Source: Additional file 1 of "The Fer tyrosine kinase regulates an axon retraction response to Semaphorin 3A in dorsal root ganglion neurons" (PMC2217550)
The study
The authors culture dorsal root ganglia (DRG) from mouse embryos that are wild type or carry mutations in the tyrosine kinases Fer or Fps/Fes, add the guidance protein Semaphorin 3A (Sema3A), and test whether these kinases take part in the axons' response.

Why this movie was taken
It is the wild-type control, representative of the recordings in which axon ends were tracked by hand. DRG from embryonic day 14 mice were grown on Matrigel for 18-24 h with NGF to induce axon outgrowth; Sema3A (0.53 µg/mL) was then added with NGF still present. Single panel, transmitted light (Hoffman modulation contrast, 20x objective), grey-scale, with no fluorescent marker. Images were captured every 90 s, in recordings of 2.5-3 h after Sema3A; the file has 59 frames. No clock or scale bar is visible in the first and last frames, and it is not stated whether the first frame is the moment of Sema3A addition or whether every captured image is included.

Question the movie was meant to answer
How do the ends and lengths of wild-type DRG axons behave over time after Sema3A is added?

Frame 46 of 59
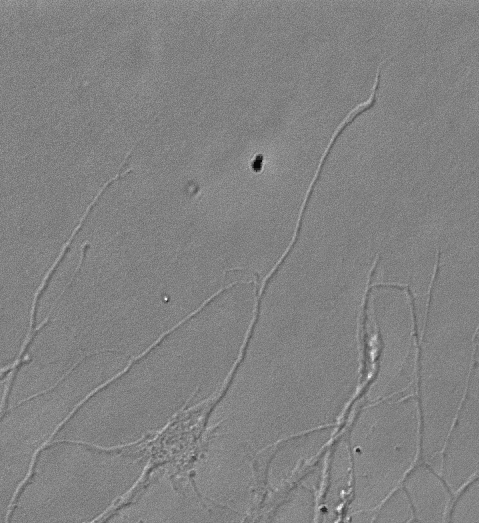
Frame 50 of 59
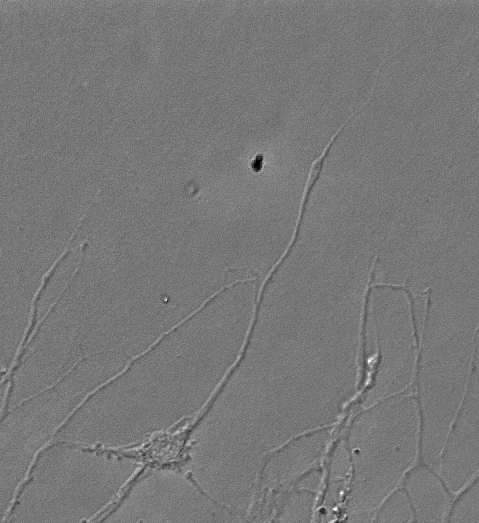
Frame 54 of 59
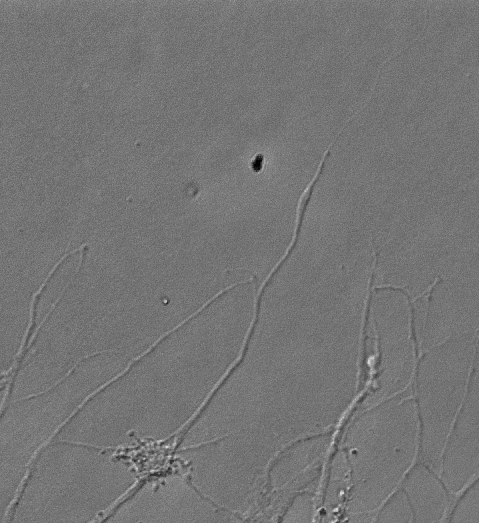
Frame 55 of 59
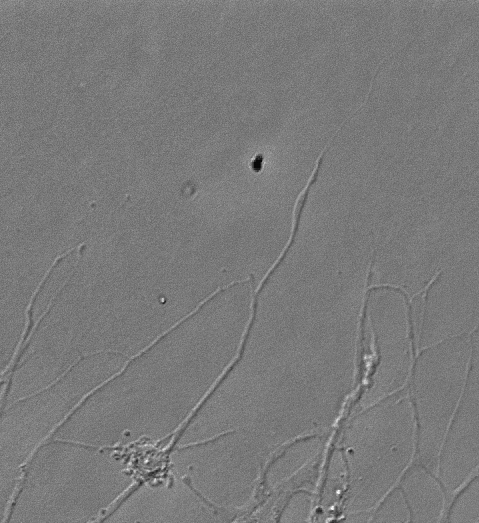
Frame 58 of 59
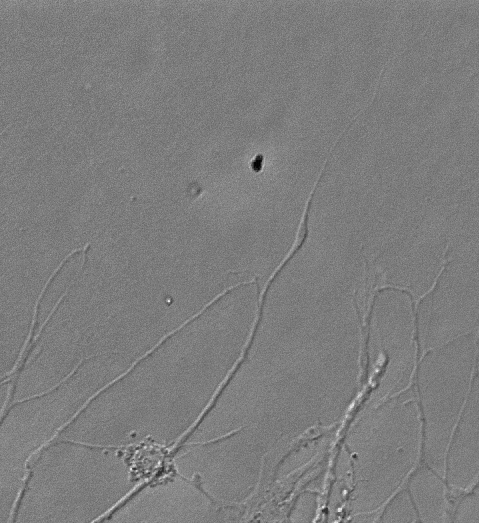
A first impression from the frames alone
A swelling forms behind the tip and travels inward while a thin thread keeps the old, bent path. Frames: around frame 42 a spindle-shaped swelling appears along the bent terminal stretch while the tip still holds. From frames 44-46 the thick end draws in and the swelling moves toward the ganglion to frame 59, slowing around frames 54-55. A faint thread still marks part of the former path at frames 50 and 58-59. Established: retracting axons often gather contents in a bulb and can leave trailing remnants. Inference: axoplasm and cytoskeleton are withdrawn faster than membrane adhesions release, so the visible thick end and the membrane end become two different ends. A hand-tracked length would depend on which is followed, which matters for comparing genotypes.

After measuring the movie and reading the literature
Retracting axon leaves a faint thread behind
In one nerve fibre pulling back after Semaphorin 3A was added, the thick part and a swelling withdrew in two bursts while a very faint, motionless thread kept the fibre's old bent course for ten frames (about half an hour if frames are 3 minutes apart); a neighbouring fibre left no lasting thread.

Limits first. This is one axon. Of two wild-type axons measured in the movie, one left a lasting thread and one did not, and the mutant movie could not be aligned well enough to test. No membrane or cytoskeletal marker exists, so the proposed cause is untested.

Within that limit the first reader saw something real. The longest axon holds its tip until about frame 43. Then its thick end and a widened region behind it travel inward at about 18 px per frame, nearly stop between frames 51 and 56, and move again at 16-21 px per frame. During the pause the thick end moves outward by 9-12 px, whichever threshold is used. The terminal stretch was already thick long before frame 42; it compacts and leaves then.

The thread needed care. The fixed black spot is on the camera or optics, and aligning on it blurs the thread and creates a false sideways jump. Aligned on beads in the sample, the thread lies exactly on the former path. With the path fixed beforehand, it exceeds all 19 off-path controls in three of three segments and four of four separate windows from frame 50 to 59. A free search was weaker and found it reliably only in the middle segment.

What is it? Its relief has the axon's light-dark order, which argues for material rather than an empty furrow, although a ridge of gel would look the same. The neighbour's path is blank by frames 56-59, so not every retracting axon marks the gel. That neighbour earlier had a thin process ahead of an inward-moving swelling, thick and branched a few frames later, so a thin end can be a living part of an axon. For the longest axon, adherent axon-derived residue is the best reading. A living tether, a shed track and a second thin fibre remain possible.

Does it affect the measurement? Ends were tracked by hand with no stated rule. Figure 6A, a crop of this movie, omits the distal half of the longest axon, and in one panel marks the neighbour's thin tip rather than its thick end. The choice of end is therefore real for that axon at that time. Nothing here shows that it changed the published means from 47 and 51 axons.

The paper does not describe the swelling or thread in what I read. The nearest paper I opened describes bulb-tipped motor branches that shed cytoplasm and can reverse (PMC3383738). What remains new is one measured example after Sema3A: a known kind of event, of modest interest.

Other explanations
(1) Gel groove or remodelled Matrigel track without membrane: about 0.17. For: stationary and unfading. Against: axon-like rather than inverted relief (12 of 12), though a compressed ridge of gel would not be inverted; the neighbour's path shows no line at fr 56-59 (ranks 5-7 of 13).
(2) A second thin fibre running with the first and revealed when the thick one left: about 0.12, overlapping with the best explanation. For: bundles and branches are common here. Against: no separate line or tip noticed before fr 42; not tested quantitatively, not excluded.
(3) Registration, ghosting or compression artefact: about 0.02. Against: separate windows, sample-locked, 19 off-path controls.
(4) Unchanged axon with a local thickness change: about 0.04. Against: along-path score falls from 26-44 to 2.6-5.5.

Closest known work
Nearest opened: PMC3383738 (passages): at mouse neuromuscular junctions, bulb-tipped branches shed some cytoplasm, appear to retract and can reverse; it cites axosome shedding (Bishop 2004, not opened). Same: bulb, material left, reversibility. Differs: motor axons in vivo, no Sema3A, no stationary thread on the old path in passages read. What is left as new: one Sema3A-treated DRG axon with a measured stop-and-go swelling and a stationary thread over the full measured 8-160 px of its old path.
PMC2217550 (opened): same movie; retraction only.
PMC4549648 (passages): Sema3A activates RhoA, growth cone collapses and retracts; NG108-15 cells; no thread in passages.
PMC7550751 (word search only): Thy-1/integrin neurite retraction; no match for trailing or remnant in the text.
PMC11706780 and PMC9786993 (abstracts only): axon swellings set by membrane mechanics; retraction fibres behind migrating cells.
Trailing remnants of retracting cultured axons are known to me from memory; not checked in print.

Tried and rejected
Black spot as fiducial (camera-fixed). Sideways jump of the thread in fr 54-59: gone after bead registration. Lasting thread on the neighbouring axon: at fr 51-55 two of three segments only just exceeded the null (2.21 vs 2.17; 2.14 vs 2.12), at fr 56-59 none; at most a brief residue. Test in the ferDR/DR movie: registration failed twice, so no genotype comparison. Ten searches surfaced no paper showing a lasting thread after Sema3A.

